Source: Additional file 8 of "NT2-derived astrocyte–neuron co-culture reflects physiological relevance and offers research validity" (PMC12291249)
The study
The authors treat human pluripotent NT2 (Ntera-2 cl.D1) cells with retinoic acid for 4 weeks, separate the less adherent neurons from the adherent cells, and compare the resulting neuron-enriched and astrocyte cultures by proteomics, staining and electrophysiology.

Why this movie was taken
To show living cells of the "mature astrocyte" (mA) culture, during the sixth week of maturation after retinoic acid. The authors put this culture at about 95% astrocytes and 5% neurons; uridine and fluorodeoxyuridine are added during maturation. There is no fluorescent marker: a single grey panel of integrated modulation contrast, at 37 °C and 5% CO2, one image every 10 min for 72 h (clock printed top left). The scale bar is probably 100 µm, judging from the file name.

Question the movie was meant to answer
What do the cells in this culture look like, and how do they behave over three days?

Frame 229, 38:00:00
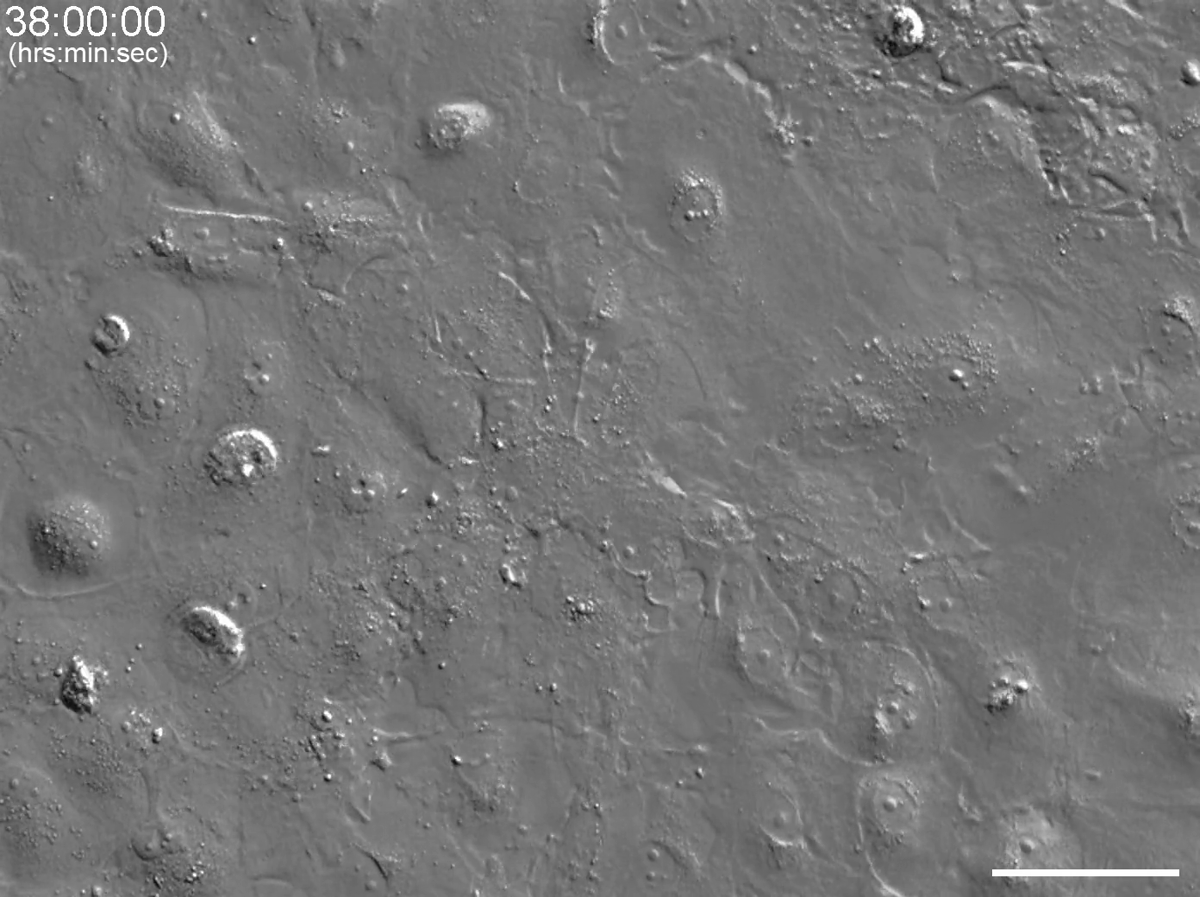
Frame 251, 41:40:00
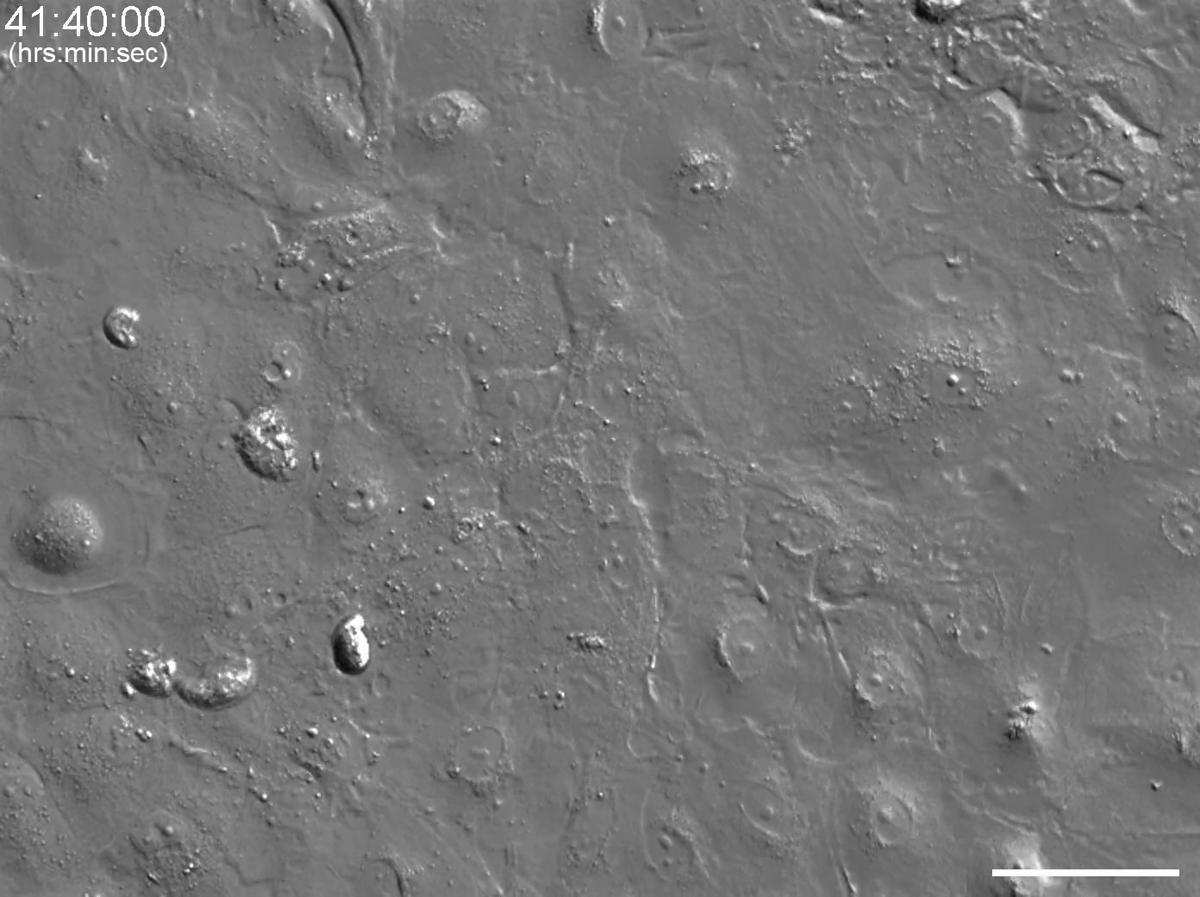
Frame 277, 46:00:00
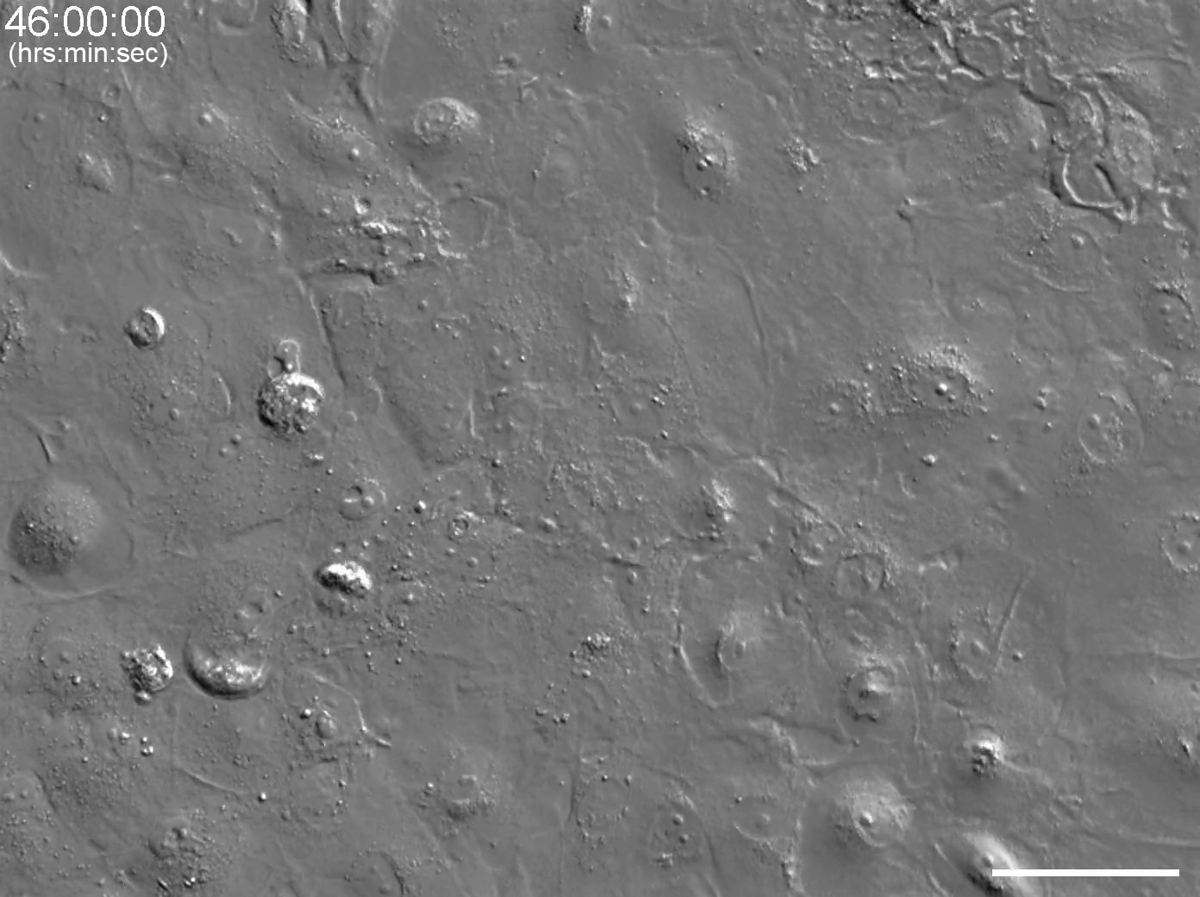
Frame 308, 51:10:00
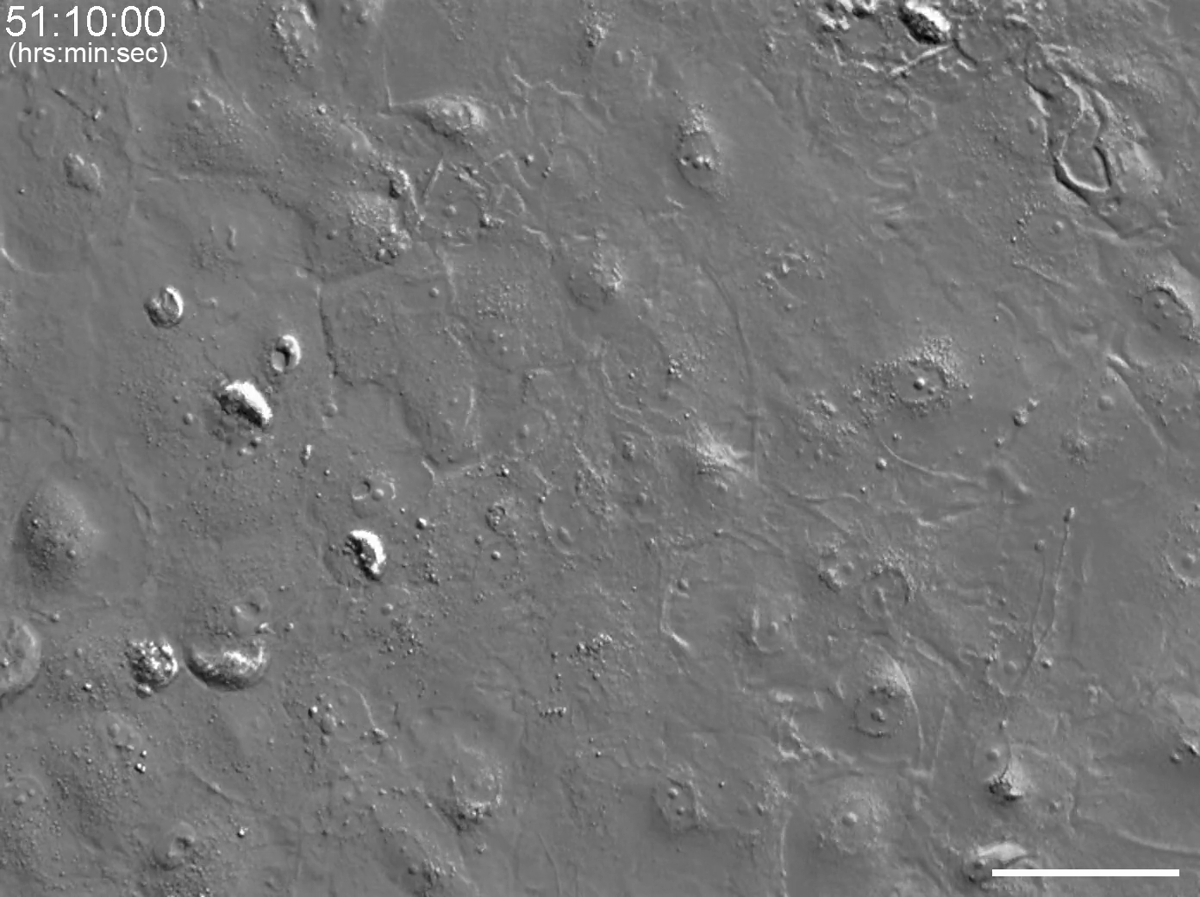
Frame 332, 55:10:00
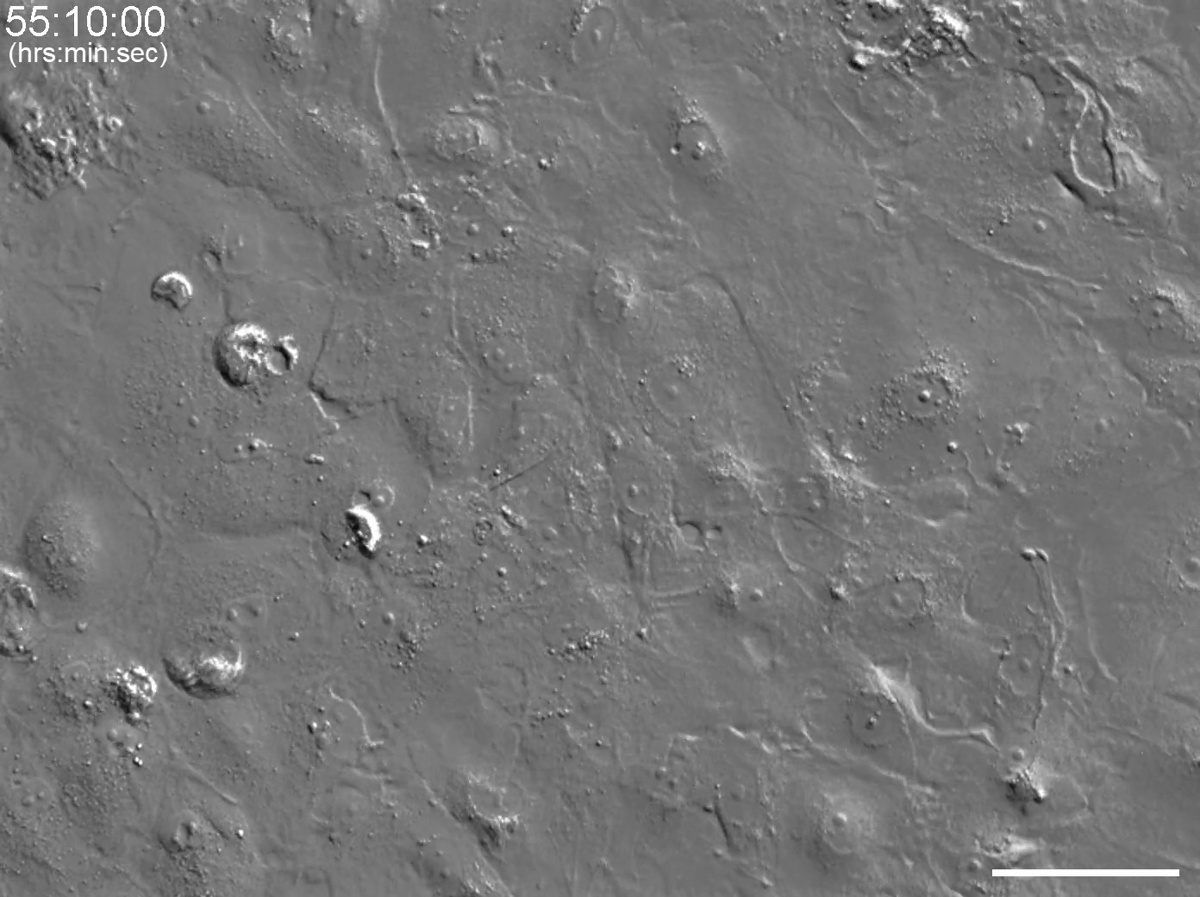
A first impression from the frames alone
Rounded bodies keep a clear dome and a moving granule crescent for many hours. Seen: different bodies adopt the same layout, a packed granule crescent beside a clear dome, and the crescent spreads and regroups on new sides. The first keeps such a form from about 35:40 to 72:00. Established: classical apoptotic cells usually fragment or lyse sooner, but swollen dying cells can hold a large clear blister. Inference: possibilities are a living rounded cell with an organised cytoskeleton, whole-cell rotation, or a giant vacuole or blister displacing organelles. The contrast is directional, but crescents on opposite sides cannot all be shading.

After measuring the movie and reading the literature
Rounded, probably dying cells keep a clear blister
In one film of a human astrocyte culture, three of three followed rounded cells showed a clear dome beside a packed cap of granules, for about 15 to 36 hours and in one of them only on and off; they look like dying cells with a blister, but no dye proves that they were dead.

The layout is real: three of three followed bodies show a packed granule cap beside a clear dome. What it means is less certain: there is no dye, so death and membrane sealing are untested, and my test for rigid turning passed in only two of three.

Body A is the clearest. A flat nucleated cell at frame 203 contracts, sheds small vesicles, is a granule-filled ball at 214, and one frame later has cap and dome. It keeps this for 36 hours. B rounds on film, gains its dome over a few frames and shows it clearly for about 18 hours; the cap lasts longer. C enters spread and shows the form on and off for its last 15 hours. A fourth body, D, does not fit so neatly: rounded and granular for about 45 hours first, a cap for only some five hours, and an unresolved angular phase at 358-359 that could be respreading or another cell.

Shading does not explain A, whose cap moved from the bright upper right to the opposite side in about 40 minutes, with rims visible. B's cap lies along the shading axis, so its direction proves little. Frames are unique and brightness stable.

Does the cap regroup or the body turn? In A the change passes through a face-on view, as a rolling two-part ball would. Granule patterns half an hour apart correlate 0.78 in A and 0.88 in B, against 0.89 in debris and 0.65 in live granular cytoplasm; C gives 0.55, below live cytoplasm. Allowing rotation helps A and debris, hardly B. Turning is therefore supported for A, a locked cap for A and B, and internal movement stays open for C.

I judge a blister on a dying cell most likely for A-C, about 70%. Contraction, A's vesicle shedding and sudden dome, and lack of respreading favour it. A giant vacuole or a living rounded cell is each possible at about 13%. That neighbours push the bodies around is inference.

One similar halo body appears in the neuron movie, unmeasured; the calcium movie cannot test it.

The paper cites this movie for viability and motility; the passages, figures and supplement pages I viewed do not describe the bodies. The nearest opened paper shows ballooned, unlysed dying macrophages lacking NINJ1 or given glycine; shrinkage and blebbing before secondary necrosis is also known. Only the setting and the long label-free follow-up are new: a modest new case of a known kind.

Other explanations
1. Living rounded cell rearranging its granules, about 13%. For: C's low coherence, D's long life and its angular form at 358-359, side changes. Against: A and B keep their granule pattern more than live cytoplasm does, and A-C do not respread.
2. Giant intracellular vacuole displacing organelles, about 13%. For: same optical picture. Against: in A the dome appears in one frame after vesicle shedding, with no growing vacuole seen in the flat cell; B and C are slower and do not exclude it.
3. Shading only, about 2%. For: B's cap lies on the bright axis. Against: A's cap moves to the opposite side and dome rims are seen.
4. Freely diffusing or convected granules, about 2%. For: C's low correlation. Against: caps stay packed on one side for hours.
A cell inside another cell was not tested; no host outline was noticed.

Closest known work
Nearest opened: PMC9754625 (passages). Same: dying macrophages, NINJ1-deficient or given glycine, keep a ballooned membrane without final lysis; human ones had lost viability. Differs: macrophages, pyroptosis, manipulated, membrane dye.
PMC12697764 (opened, passages): HeLa shrinkage, blebbing, then secondary necrosis; no lasting dome in the passages returned.
Abstracts only: PMC12401683 (NINJ1 on apoptotic bodies), PMC3083409 (giant membranous vesicles in necrosis), PMC3312890 (astrocytes engulf dead cells).
Left as new: only the setting and the label-free duration (about 15 to 36 h, 3 bodies, one film) in unmanipulated NT2-derived cultures; the mechanism is not new or tested.

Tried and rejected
Texture-centroid tracking jumped from A to neighbouring debris and lost C; replaced by hand anchors plus circle fits (a check crashed, rerun as). Fit radius is limited by the search range and centres jitter, so radii are approximate and rotation totals were not used; jumps over 45 deg number 11 (A), 7 (B), 7 (C), 15 (D) and mix turning with fit error. D's direction and C's fits at 367-373 discarded. Rounding area was uninformative. A random-disc null was made for granular fraction only (95th percentile 0.35, 99th 0.49; body medians 0.59-0.82), not for polarity. Live and debris references are one set each (40 discs; one clump, 13 time points). Withdrawn from my first draft: that the dome follows rounding within minutes to hours in most cells (D contradicts it) and 24 h for B's visible dome (about 18 h is safe).

